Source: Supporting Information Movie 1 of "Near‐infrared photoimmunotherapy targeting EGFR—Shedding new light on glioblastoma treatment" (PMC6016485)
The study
The authors attach a near-infrared-excitable phthalocyanine dye, IR700DX, to a small (about 7 kDa) affibody that binds the receptor EGFR, and test its binding, uptake and light-triggered effects in glioblastoma cell lines, spheroids and mouse tumours.

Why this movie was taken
It follows individual cells in the in vitro light-treatment experiments. It most likely shows U87-MGvIII human glioblastoma cells, which overexpress EGFR (the EGFRvIII line), grown as a flat monolayer and given the conjugate. Red is fluorescence of the affibody–IR700DX conjugate; grey is the transmitted-light (phase-contrast) image. Single panel. Light was delivered with the 639 nm laser (5 mW) of a Zeiss LSM700 confocal microscope, and cells were monitored for up to 2 h after irradiation. The movie has 17 frames; no clock or scale bar is visible in the frames supplied, and the frame interval, the exact moment of irradiation relative to the first frame and the conjugate dose for this movie are not stated.

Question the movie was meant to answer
Does the appearance of conjugate-loaded cells change after red-light irradiation, and if so how, when and in which cells?

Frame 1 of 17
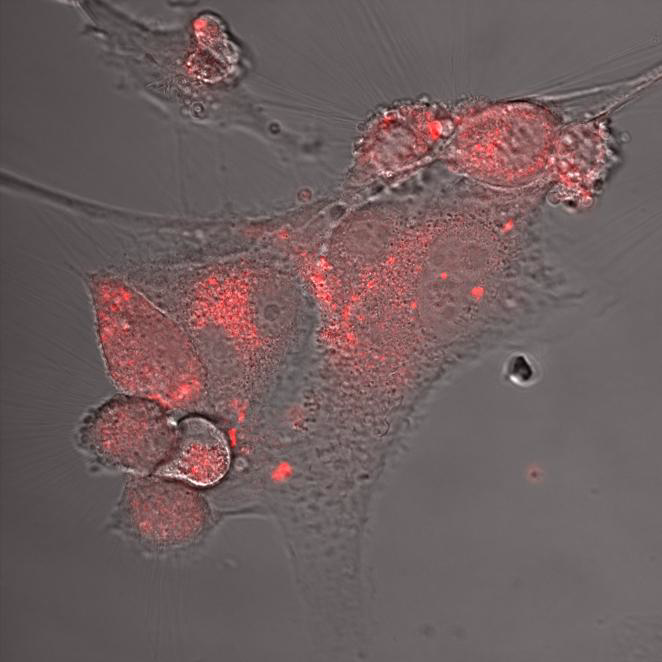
These glioblastoma cells, probably U87-MGvIII, have bound the affibody–IR700DX conjugate through EGFR and taken much of it inside. Ligand-occupied EGFR is normally internalised into endosomes and then recycled or sent to lysosomes. That fits the conjugate here, which is packed in granules beside the nucleus of the broad, spread cells. The nuclei lack granules but carry a dimmer, even signal, about a third to a half of the perinuclear level, which may be conjugate inside them or cytoplasm above and below. A continuous bright rim at the plasma membrane is not obvious, although surface-bound conjugate could be too dim to stand out.

The experiment asks what happens when red light excites this dye. In other work, IR700 conjugates damage membranes on illumination, through reactive oxygen species and a light-driven change in the dye's solubility, and target cells swell, bleb and rupture within minutes [PMC5732807].

The cells do not start out uniform. The central ones are flat, with intact nuclei and fine fibres anchoring their edges, while several neighbours are rounded. One of these already carries a smooth, clear bulge that excludes the granular, conjugate-loaded cytoplasm, as a bleb would. The rounded cells at the upper edge of the group have knobbly margins, and in the isolated cell the bright conjugate sits in a compact, refractile body on a much dimmer spread part. These could be early light damage, prior stress or, for some of the rounded cells, mitosis or loose attachment; the unknown irradiation time leaves this open.

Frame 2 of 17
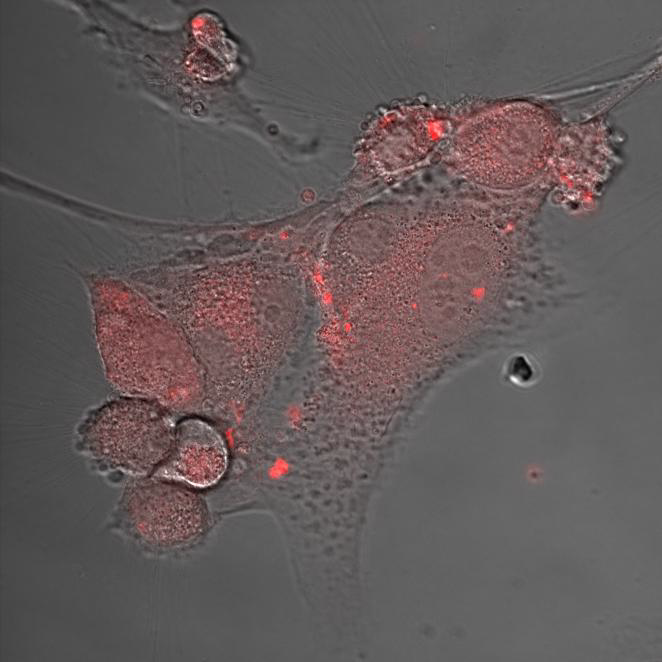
The cells are losing the granular conjugate signal inside them before their shape changes much. In the broad cells, the dense perinuclear clusters have faded by roughly a third to a half and a finer, more even haze remains in the cytoplasm. The spindle-shaped neighbour also looks smoother. This would fit light-excited IR700 damaging endosome and lysosome membranes so that conjugate leaks into the cytosol, but bleaching of the dye by the same light would also dim the granules, and both may be happening. A faint even background over the medium vanishes too, so part of the drop may be washed-out free conjugate or a change in imaging; it is too small to explain the granule loss.

The diffuse signal does not fall in step. Allowing for that background, it holds steady over the spindle cell's nucleus, which now matches its cytoplasm, and rises somewhat over the large central nucleus, as redistribution from granules would predict. Compact clumps between and beside cells also stay bright. They are probably dense aggregates or debris holding so much dye that some bleaching would not show.

The plasma membranes appear to hold for now. The broad cells stay spread, and the pre-existing clear bulge has barely changed. The dark spots in the thin cytoplasm of the large central cell were already present at the start and are only slightly sharper, which focus alone could explain.

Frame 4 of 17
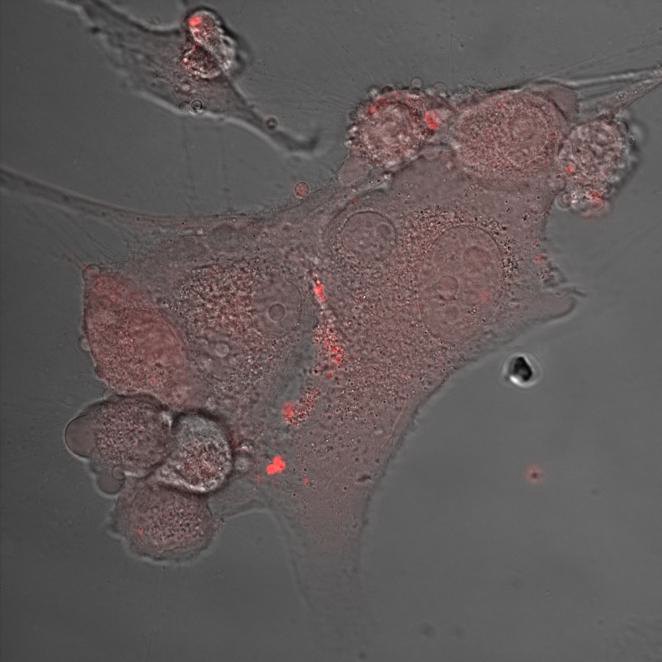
The cells have begun to swell and bleb, as expected if light-damaged membranes let in ions and water and the cortex detaches. Small smooth bulges on the rounded cells enlarge into granule-free blebs, and clear skirts of cytoplasm spread around the upper group. The large central cell loses its ragged fringe for a smooth edge with a blunt lobe, and its nuclear envelopes and nucleoli stand out more sharply. That would fit nuclear swelling, though focus may contribute.

Conjugate granules keep fading while a diffuse signal rises in the thin extension of the central cell to about three times its earlier level. Bleaching alone cannot produce that rise. Endosomal leakage would, but so would thickening of the cytoplasm, which brings more of an existing haze into the imaged layer; the loss of the dark spots there suggests that it has thickened, so both may contribute. The spindle-shaped cell's nucleus is now slightly brighter than its cytoplasm, because the granular cytoplasm dims faster. Some conjugate, small enough for nuclear pores, may have entered it.

The rounded cell with the pre-existing clear bulge responds differently. It loses about half its conjugate signal and the bulge becomes finely granular instead of expanding, so it may have been the bright optical edge of a rounded cell rather than a true bleb. New blebs remain sharply bounded, with no visible rupture, and the isolated cell changes little in shape.

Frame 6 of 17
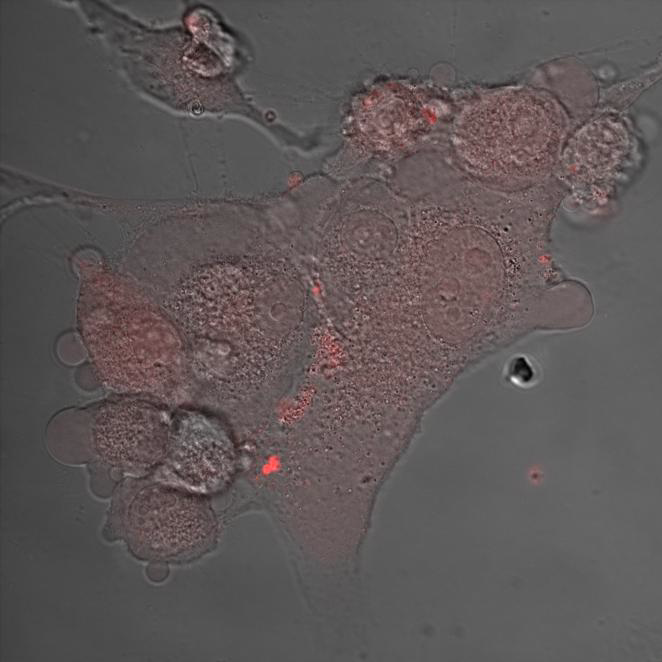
The cells are now ballooning, with water entry and a failing membrane–cortex attachment probably reinforcing each other. The central cell's blunt lobe inflates into a smooth balloon, the spindle-shaped cell grows blebs along its flank and tip, and broad clear domes lift around the upper group and over the spread cell on the other side. Most of the expansion comes in the latter part of the interval, although frames may not be evenly timed. None of these large blebs retracts, as cortex-driven blebs usually do once actin and myosin reassemble.

The blebs carry a faint, even conjugate signal but no granules, consistent with cytosol containing leaked conjugate while organelles stay behind. The spindle cell's nucleus now stands out clearly, roughly a quarter brighter than the cytoplasm beside it. Its own signal is falling, only more slowly than the cytoplasm's, so the contrast fits conjugate that is inside the nucleus and lost less quickly, but it does not show fresh entry.

The nuclei have not clearly enlarged, so my suggestion of nuclear swelling is weakened. Bleb outlines remain intact, and the isolated cell has lost conjugate brightness without ballooning, showing that the response differs between cells.

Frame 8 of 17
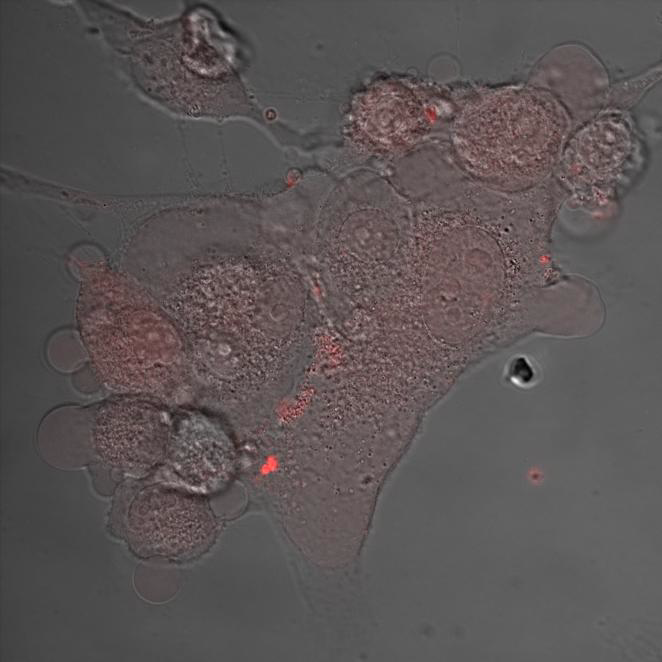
The cells keep taking in water through blebs that now look passive. The lowest rounded cell shows this best: its small bleb grows steadily to nearly twice its diameter, roughly a sevenfold gain in volume if it is spherical, while the cell body does not visibly shrink. Net water entry therefore seems more likely than cytosol simply being squeezed from body to bleb. Folded membrane and membrane peeled off the cortex probably supply the extra surface.

A clear bleb enlarges in the corner between that cell and its refractile rounded neighbour, either of which could own it. The central cell's balloon and the upper group's domes expand, and established blebs still do not retract. Impaired ion pumping or cortex repair would explain this, but neither is measured here.

Organelles and nuclei remain in the cell bodies. The blebs stay faintly and evenly labelled, with sharp outlines and no visible rupture. In the isolated cell, the compact body loses most of its remaining conjugate while the dim spread part beside it gains slightly and its nuclear outline appears. Conjugate may be leaking from one to the other as the spread part thickens, so this cell may be responding late, although focus could contribute.

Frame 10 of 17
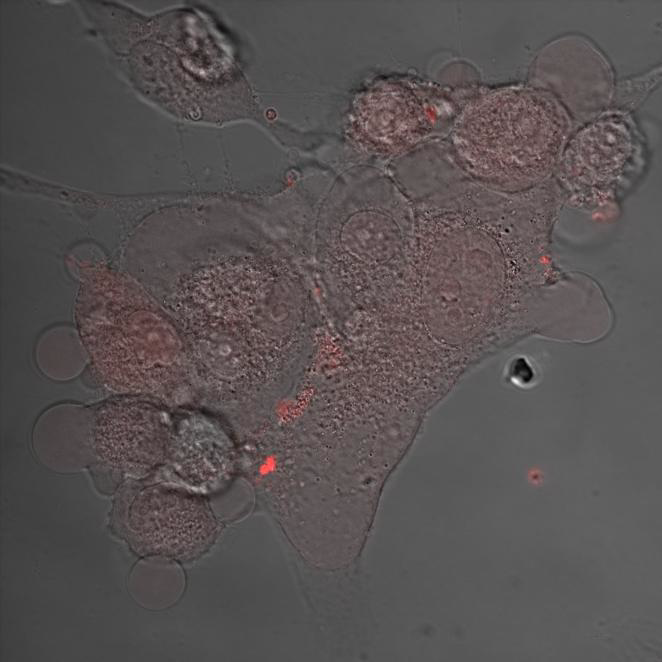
The cells are still gaining water, and pressure is shifting between neighbouring blebs. The lowest rounded cell's bleb gains roughly half in volume if spherical, and the central cell's balloon extends only slightly, so some established blebs are expanding more gently.

On the spindle-shaped cell, the larger flank bleb doubles in volume if spherical while its smaller neighbour shrinks stepwise to a sliver. The gradual loss, with two separate outlines still visible halfway through, favours drainage of the more strongly curved, higher-pressure bleb into the larger one over sudden fusion; retraction or loss from focus is also possible. A conjugate-tinted bleb emerges beside a paler one on the upper group, showing that the cortex still fails at new sites.

The spindle cell's nucleus continues to stand out above its cytoplasm in conjugate signal, with a brighter, nucleolus-like spot. Both are dimming, and the contrast comes from faster loss in the cytoplasm, so this is better read as conjugate held in the nucleus than as new entry. The isolated cell becomes broader and its nuclear outline clearer, supporting delayed swelling without large blebs. No bleb visibly bursts.

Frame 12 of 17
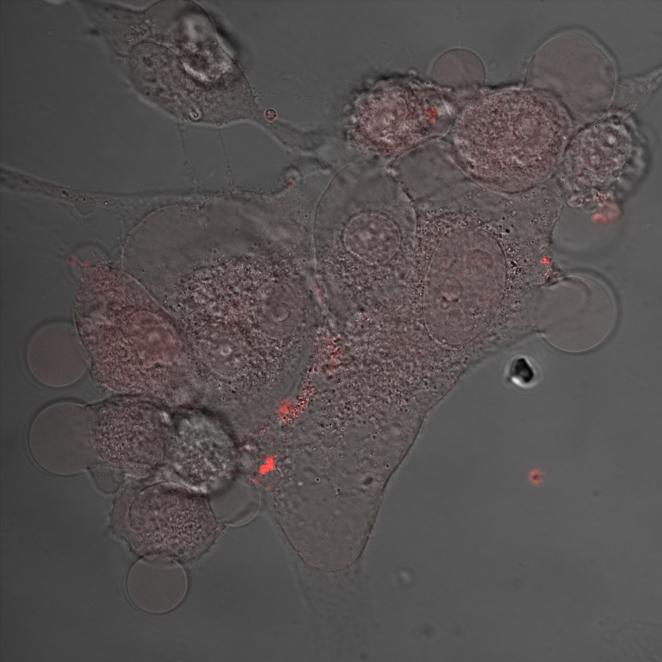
The cells keep swelling, and pressure is now reshaping established blebs as well as enlarging them. The central cell's elongated balloon rounds into a near-sphere joined to the body by a narrower neck, the shape expected when internal pressure smooths a membrane with little cortex left to constrain it. The spindle-shaped cell's flank bleb gains roughly 70% in volume if spherical, while the lowest cell's bleb gains less, so growth is not synchronised. The last sliver of the smaller flank bleb has gone. On the upper group, the conjugate-tinted bleb enlarges and its paler neighbour is no longer distinct, through fusion or overlap.

Conjugate signal fades slowly in the spindle cell, by about a tenth, as it does in its neighbours. Its nucleus dims with its cytoplasm and stays more than a third brighter, so retention there continues. Bleaching, dilution by incoming water or slow escape through a leaky membrane could each contribute to the general fading, and nothing here picks out one cell as newly leaky.

The isolated cell appears to raise a smooth dome at its far edge, so it may be blebbing late rather than only broadening. No bleb visibly bursts, and nuclei do not clearly enlarge.

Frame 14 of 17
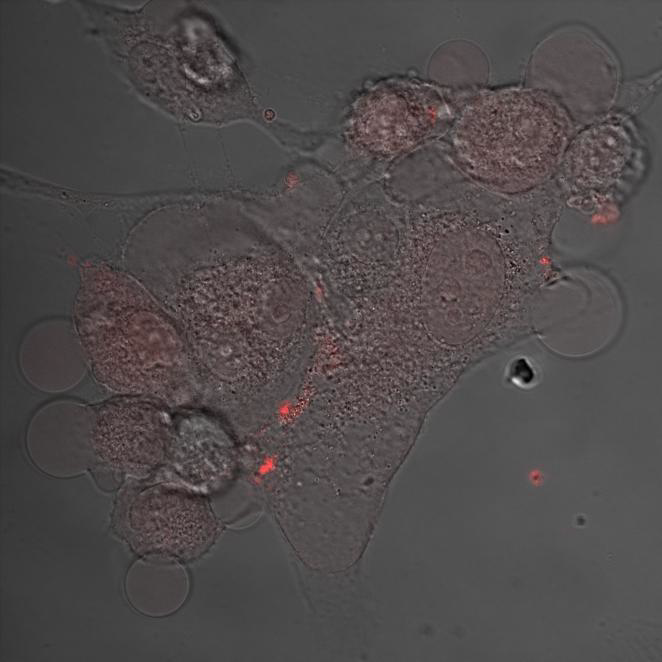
One swollen cell now loses pressure abruptly, the first likely rupture in this movie. The cell with the round nucleus, wedged between the large central cell and its broad neighbour, keeps its clear dome for the first half of the interval. By the current frame the dome has collapsed, granular cytoplasm lies closer around the nucleus, and the nuclear outline has lost contrast. In the same step its conjugate signal falls by about 40% over the nucleus and a quarter in the cytoplasm, while neighbouring cells lose only a few per cent. Bleaching would have dimmed them all, and draining cytosol into another bleb would not empty the nucleus, so a membrane tear that releases soluble contents is the best explanation. A clear bulge that swells at the adjacent edge at the same time may be the neighbour expanding into the freed space. Without a dye-entry marker, lysis is probable but not proven.

Other cells remain sealed enough to swell: the central cell's balloon gains roughly 50% in volume if spherical, and the upper tinted bleb also enlarges. The spindle-shaped cell loses its small tip bleb while its flank bleb grows by about 40%, again as if smaller blebs drain into larger ones. Membrane failure is therefore cell by cell, and this collapse does not visibly deflate the surrounding blebs.

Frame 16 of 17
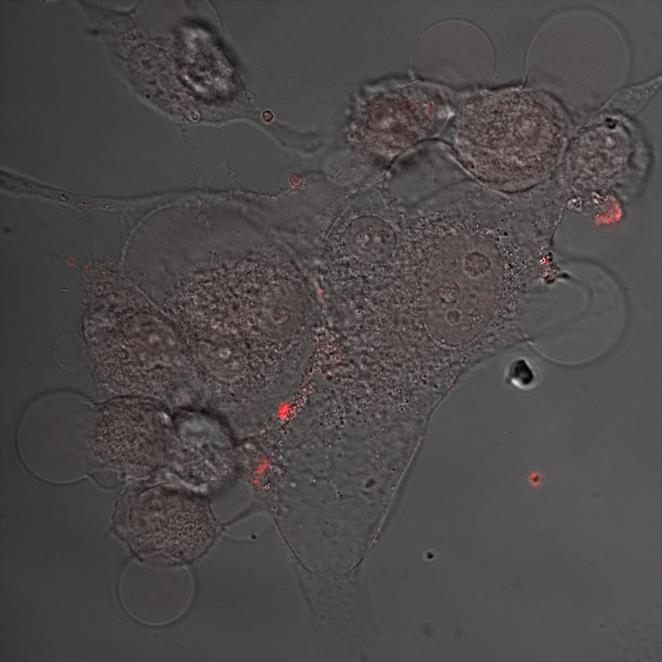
The spindle-shaped cell now probably ruptures. Its large flank bleb is still full halfway through the interval but is reduced to a faint, small, unlabelled remnant by the current frame, while the cell narrows and loses about half its diffuse conjugate signal. The broad neighbour and the lowest cell lose only about a tenth in that step, so bleaching is a small part of it and a torn membrane releasing cytosol is likely. Without a dye-entry marker, this remains an inference.

The large central cell also becomes leaky, but without collapsing. In the same step it loses about 40% of its cytoplasmic conjugate, half in its long extension and more in its balloon, while the balloon still grows. Swelling dilutes the balloon by only about a fifth, so small molecules such as the conjugate are probably escaping through a membrane that keeps its shape. Its nucleoli stand out sharply, as loss of soluble nuclear material would produce, although focus has changed as well.

The clear bulge beside the earlier collapsed dome has flattened, so it too failed or drained, and the round nucleus nearby looks smaller and sharper. Other cells remain sealed and swelling: the upper tinted bleb more than doubles in volume if spherical, the lowest bleb gains roughly 60%, the rounded cell beside the spindle cell enlarges its bleb by a similar amount, and the isolated cell's dome enlarges. Most change comes in the second half, so frames may be unevenly spaced.

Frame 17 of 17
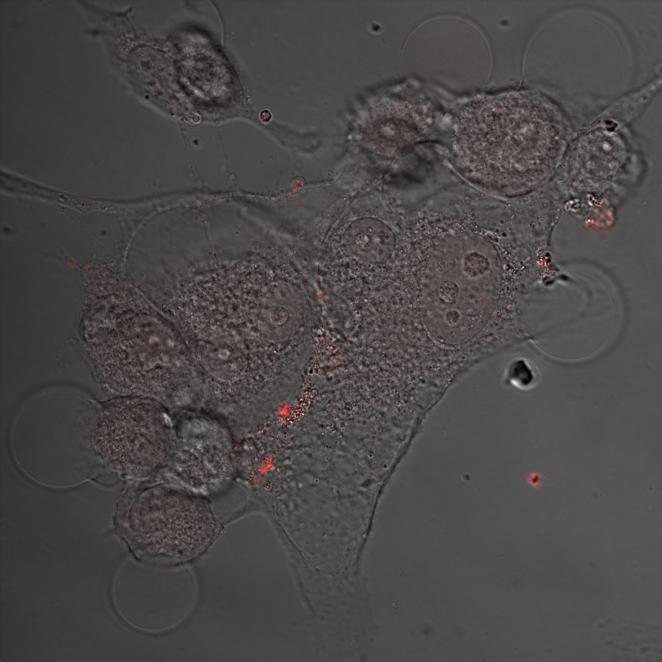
A further cell, the outer rounded one of the upper group nearest the isolated cell, may have failed. The clear bulge beneath it collapses, its margin becomes ragged and it loses rather more conjugate signal than its rounded neighbour. Lifting or detachment out of focus could also cause the dimming. The bleb above stays full, so it either belongs to the neighbour or has sealed off at its neck. The small cell at the opposite end of the upper group loses about half its conjugate signal without collapsing, so it too may have become leaky.

The clear bleb beside the lowest cell collapses while that cell's larger bleb gains roughly 50–60% in volume if spherical. Either one bleb can fail without lysing its cell, or the lost bleb belonged to the refractile neighbour. The large central cell's long extension narrows and loses its smooth outline, and its balloon stops growing, as expected if its leaky membrane no longer holds pressure. The spindle-shaped cell's bleb remnant breaks down to a ragged trace, supporting rupture there.

Over the whole movie, fading conjugate granules precede ballooning that is not reversed, then loss of conjugate and of pressure cell by cell, in a necrosis-like pattern. Without an unirradiated control or a dye-entry marker, neither the light dependence nor the deaths are proven here.

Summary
These glioblastoma cells, probably U87-MGvIII, begin with the affibody–IR700DX conjugate concentrated in perinuclear granules, consistent with EGFR-mediated uptake into endosomes and lysosomes (frame 1). Granule signal fades by frame 2. By frame 4 a diffuse signal has about tripled in the central cell's thin extension, which bleaching cannot explain; leakage into cytosol, thickening of the cytoplasm or both can. Small blebs form by frame 4 and become large, smooth balloons by frames 6–10. They enlarge without the usual cortex-driven retraction, while organelles and nuclei stay in the cell bodies. Net water entry through damaged membranes, with failed membrane–cortex attachment, best explains this.

Integrity is then lost cell by cell. The round-nucleus cell collapses and abruptly loses conjugate by frame 14, and the spindle-shaped cell does so by frame 16. In that step the central cell also loses about 40% of its cytoplasmic conjugate while its balloon stays inflated. An outer rounded cell may follow by frame 17. Other balloons still grow at the end. This resembles necrotic swelling, although death was not measured. In other work with this affibody conjugate and U87-MGvIII cells, 35–43% stained as necrotic and 8–12% as apoptotic within 1 h of irradiation [PMC8780306]. Without a clock, only the order of events is known; the authors monitored cells for up to 2 h.

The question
Partly answered. Conjugate-loaded cells clearly change: granules fade (frames 1–4), blebs appear (frame 4) and balloons expand (frames 6–17), with probable membrane failure at frames 14 and 16 and possible failure at frame 17. Nearly every visible cell responds, but differently: the central, spindle-shaped and most rounded cells balloon early, whereas the isolated cell broadens by frame 10 and has a large dome by frame 17. One rounded cell with a clear bulge in frame 1 loses conjugate quickly but never clearly balloons.

The movie cannot show that light caused these changes or how soon after irradiation they began. The irradiation time is unknown, and there is no unirradiated, light-only or EGFR-negative control; the paper's other movies show labelled spheroids, not such controls.

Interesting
1. Leakiness and collapse can separate. By frame 16 the central cell loses much of its conjugate although its balloon still grows, whereas the round-nucleus and spindle-shaped cells lose signal and pressure together. Small pores may pass the roughly 7 kDa affibody conjugate before the membrane tears. Confidence is moderate. Test with entry dyes of several sizes imaged alongside bleb volume.

2. Nuclei seem to resist the swelling and to keep conjugate. The large nucleus hardly expands while its cell balloons, and its nucleoli stand out sharply by frames 16–17. The spindle cell's nucleus goes from dimmer than its cytoplasm (frame 1) to clearly brighter (frame 6 onward), mainly because the cytoplasm loses signal faster. Retention by binding is a guess. Confidence is low to moderate because focus shifts. Test with nuclear volume imaging and tagged nucleolar and soluble nuclear proteins.

3. Response timing differs between neighbours, and loading may be part of the reason. The isolated cell's bright conjugate sits in a compact body, while its spread part, which domes late, is very dim at first; yet the bright refractile rounded cell never clearly balloons. Total brightness is therefore a poor guide. Confidence is low, with few cells. Quantify surface and internal conjugate per cell against time to blebbing, including with uptake blocked.

